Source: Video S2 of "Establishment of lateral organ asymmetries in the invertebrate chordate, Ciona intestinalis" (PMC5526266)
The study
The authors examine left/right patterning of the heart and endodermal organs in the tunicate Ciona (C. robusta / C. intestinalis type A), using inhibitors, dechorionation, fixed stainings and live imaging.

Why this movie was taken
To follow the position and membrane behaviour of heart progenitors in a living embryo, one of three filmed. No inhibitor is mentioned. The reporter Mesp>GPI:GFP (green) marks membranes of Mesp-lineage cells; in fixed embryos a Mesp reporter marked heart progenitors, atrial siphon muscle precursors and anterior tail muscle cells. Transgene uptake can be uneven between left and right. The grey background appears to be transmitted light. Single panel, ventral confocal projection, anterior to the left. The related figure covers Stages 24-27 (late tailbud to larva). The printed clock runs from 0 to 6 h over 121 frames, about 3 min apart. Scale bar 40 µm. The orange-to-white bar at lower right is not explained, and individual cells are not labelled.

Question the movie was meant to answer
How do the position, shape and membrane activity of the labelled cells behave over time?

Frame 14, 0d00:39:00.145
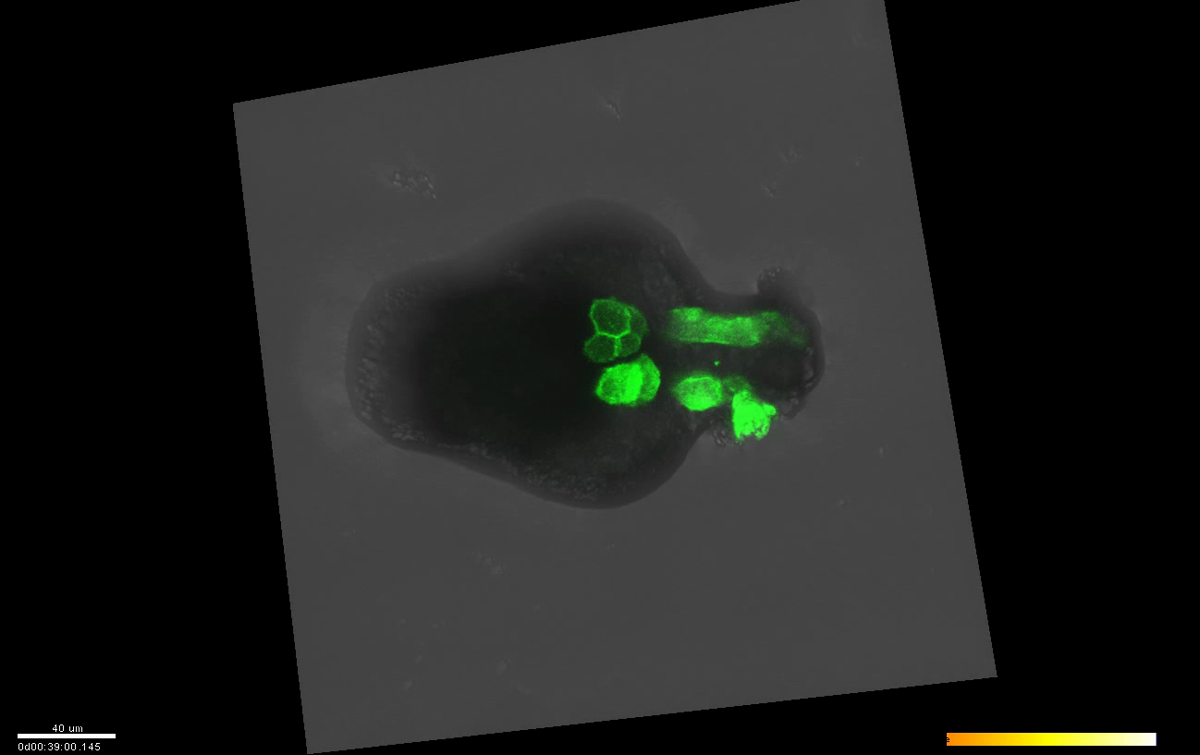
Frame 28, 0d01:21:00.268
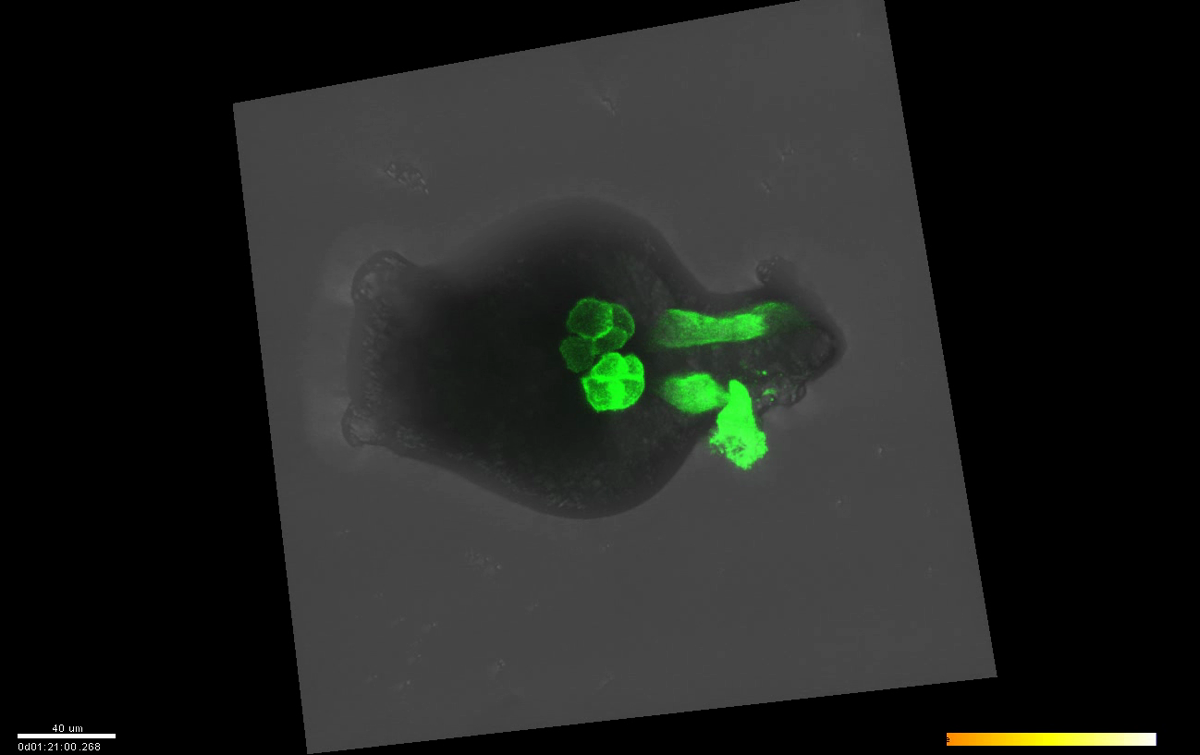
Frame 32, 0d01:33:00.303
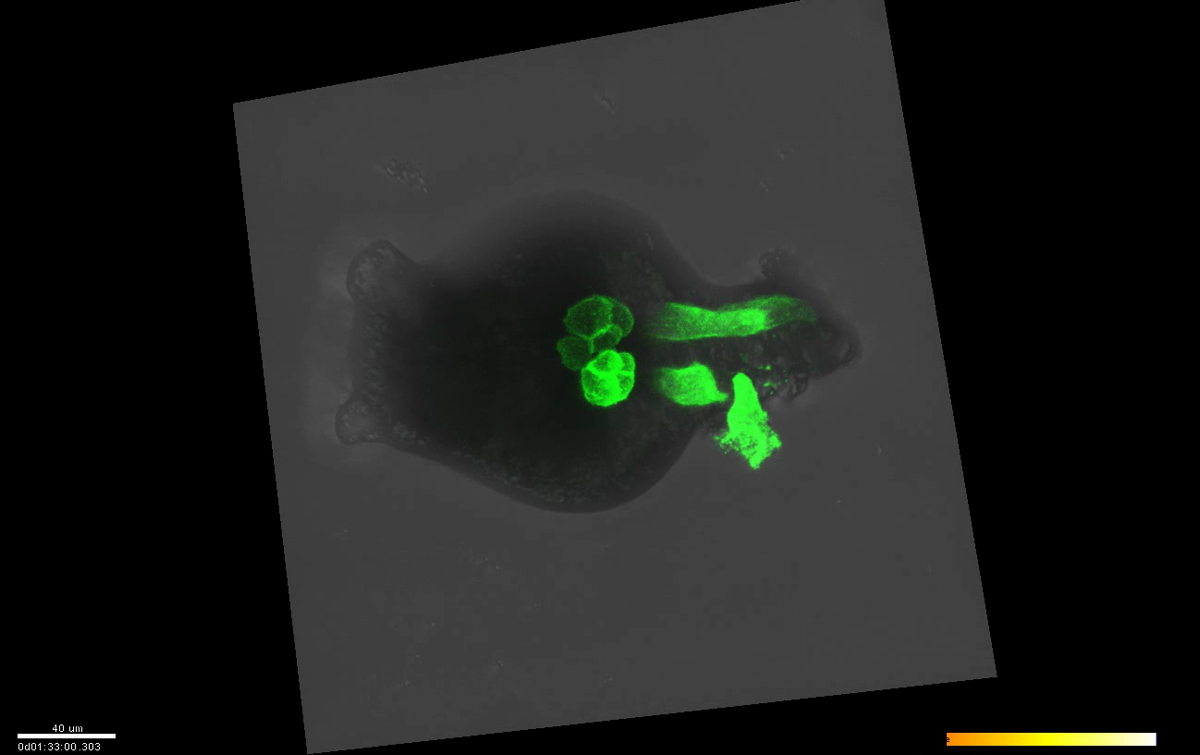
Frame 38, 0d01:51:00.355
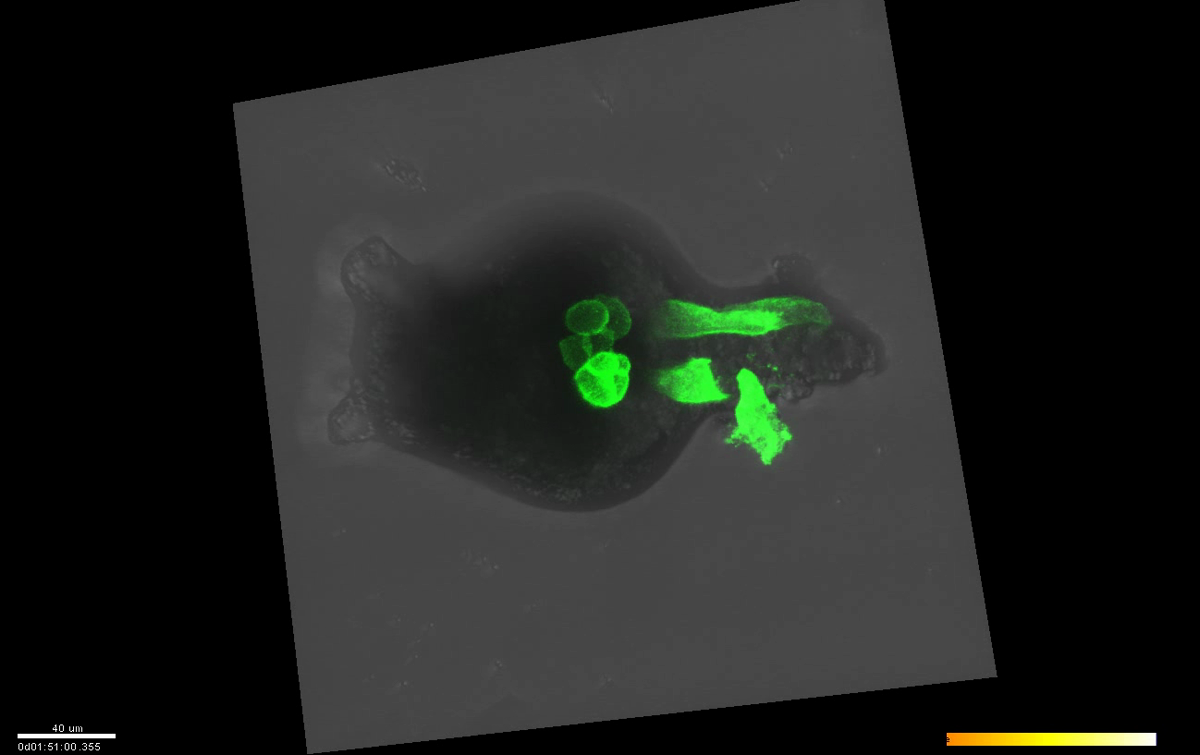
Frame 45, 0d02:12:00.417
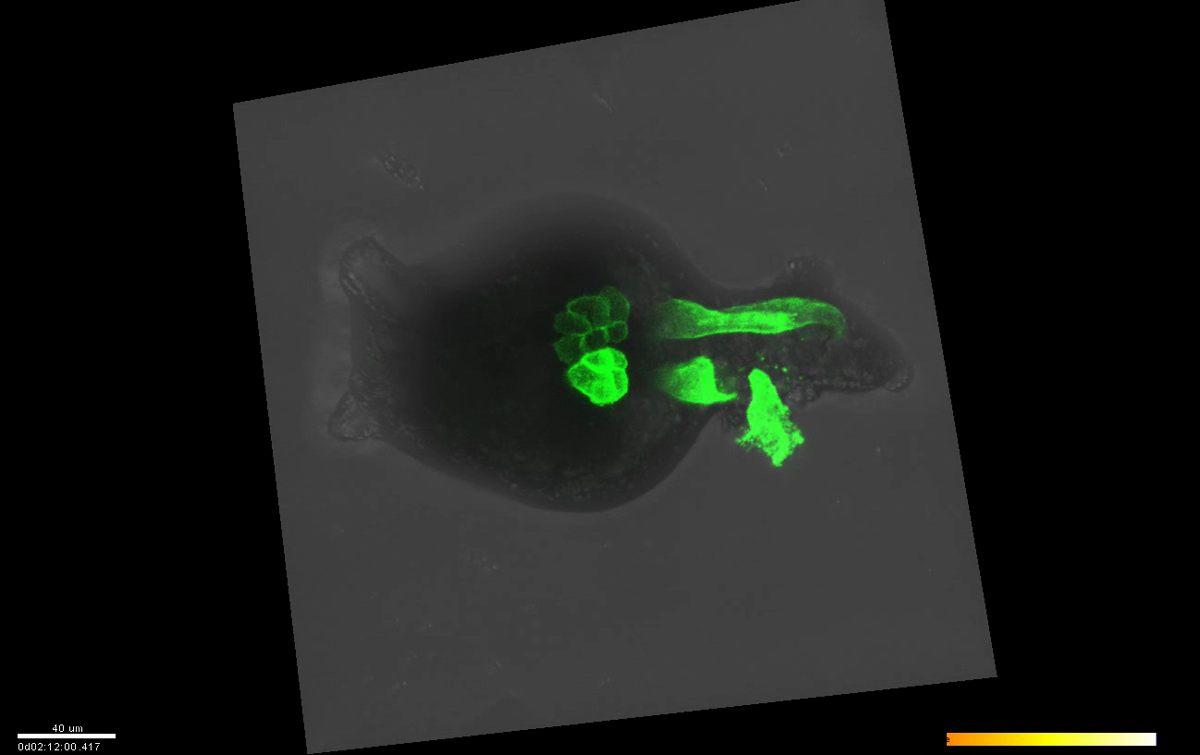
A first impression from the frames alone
Small, probably heart-fated sisters cycle about 45 min longer than their large lateral sisters. Seen in frames: the right front cell divides near 156 min. Its large lateral daughter divides near 291 min (about 135 min later) and its probable small daughter near 339 min (about 183 min later). The right rear cell divides near 168 min, and its daughters follow near 309 min (about 141 min) and 351 min (about 183 min). The left lateral cells take about 147 and 132 min. The two small cells have equal intervals at 3 min sampling, so the 12 min front-to-rear lag of their mothers is preserved. The likely first heart precursors take longer still, about 192-231 min. Established knowledge: this division separates heart from siphon muscle fate. Inference: cycle length may be set at the unequal division, by inherited size or by fate, so the siphon muscle branch re-enters mitosis first. Daughter identity is inferred from position.

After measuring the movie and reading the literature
Heart-side sisters divide later than muscle-side sisters
In all 7 sister pairs that could be scored (of 12 present) in three sea-squirt embryos, the small heart-side daughter of an unequal division waited about 24 to 48 minutes longer before dividing again than its large siphon-muscle-side sister; 4 of these pairs, from two embryos, are clear.

The limits come first. These films show cell outlines only, so daughter fate is inferred from position, and nothing here can tell what sets the interval. That needs a nuclear and fate marker, and daughters made equal in size or altered in signalling.

In Ciona each heart/siphon-muscle progenitor divides unequally twice. Each time the small daughter nearer the midline becomes heart; the large lateral one stays multipotent, then becomes siphon muscle founder (published). Does the small sister wait longer to divide?

In every pair that could be scored, yes: 7 of 7, from three embryos. Five of the 12 pairs present could not be scored. Four of the seven are clear, one is bracketed and two are probable. On the bright right side of the main movie, the front mother divides at 156 min, her large daughter at 291 and her small one at 339; the rear mother at 168, her daughters at 309 and 351. The first reader's times hold. In S3 the left pairs give about 171 against 147 min and 174 against 141, and a right pair 177-186 against about 141. In S4 one probable pair gives 220 against 176-180 (clock 39), and a dim main-left pair points the same way. In the earlier round, seven timed first heart precursors in two embryos took 190-231 min, and their large sisters' class 90-114.

Several measurements narrow the claim. The lag is 24-48 min, not a fixed 45. Absolute times overlap between embryos: S4 muscle founders (164-180 min) are as slow as S3 second heart precursors (171-174), so the rule holds only between sisters. The equal 183 min intervals and kept 12 min stagger are not repeated in S3. Area ratios (0.59, 0.62, 0.75) do not rank with lags (24, 48, 33 min), though three projected areas are no fair test of size. ERK is reported active only in the large cells, so signal, size and fate are confounded.

The source paper gives no division times in the text searched, in Fig. 4 or in the supplement. The order itself is not a surprise: PMC3849182 counts four muscle and six heart cells per side at 20 hpf, which by arithmetic means second heart precursors are the last to divide. What remains new, as far as I could read, is the paired live interval. Two likely sources, Stolfi 2010 and Razy-Krajka 2014, were not available. A modest, quantitative result with its mechanism open.

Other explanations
(1) Inherited volume as main cause (about 0.35). For: the small cell is later in every scored pair; FHPs are small too. Against: three area ratios do not rank with lag; n=3 and projected area is a poor proxy, so this is not a fair test.
(2) Fate or signal as main cause (about 0.45). For: active ERK is reported in large STVCs and ASMFs and not in FHPs or SHPs (PMC5809146). Against: nothing here tests it.
(3) A late developmental time window for heart-cell mitosis, not an interval counted from birth (about 0.15). For: main right FHPs and SHPs all divide between 267 and 351 min. Against: FHPs divide before SHPs in main and S3.
(4) Misassigned daughters (about 0.05 for the 4 clear pairs, about 0.25 for the S4 and main-left pairs). Against: the clear cells stay in view from birth to division.
(5) Photodamage or slow imaging: would slow both sisters; S4 is slower overall and keeps the order.
(6) Display, repeated frames or fading: divisions are changes of cell walls, and S3 and S4 clocks advance evenly.

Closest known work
Nearest: PMC3849182 (opened, passages). Control 20 hpf larvae have four COE+ and six COE- cells per half (means 3.8 and 5.7). Same: by my arithmetic ASMFs and FHPs have divided and SHPs have not, so the order is already implied. Differs: fixed counts, no intervals, no sister comparison. Left as new: paired live intervals and the size of the lag.
PMC5809146 (opened, passages): same lineage and size asymmetry; FHPs start dividing or have divided at 18 hpf; four ASMPs per side at 20 hpf; ERK active in large cells only. No sister cycle comparison in the passages read.
PMC12705688 (opened, passages): TVC cycle and transcriptome maturation; no ASMF/SHP interval found.
PMC4356046 (opened, passages): Molgula, same two unequal divisions at about 6 and 7.5 hpf; later intervals not found.
PMC3946487 (abstract only): fate sets number of division rounds in ascidians.
PMC10911278, PMC7972452 (abstracts only): unequal daughters in C. elegans. That smaller sisters often cycle more slowly there is established knowledge, not read here.
Stolfi 2010 and Razy-Krajka 2014 were not found by search and not read; a last search found nothing closer.

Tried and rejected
Five of 12 second-round pairs are uncounted: main left front, S3 right front, S4 right front and both S4 left pairs could not be followed to a clear call, even with local contrast. These are missing data, not support. Watershed areas worked for three pairs and failed for the main right rear. The first reader's exact equality of 183 min and preserved 12 min lag were dropped as evidence: n=2 at 3 min sampling and not repeated in S3. 'About 45 min' was replaced by 24-48 min. 'Set at the unequal division' was dropped as untested.

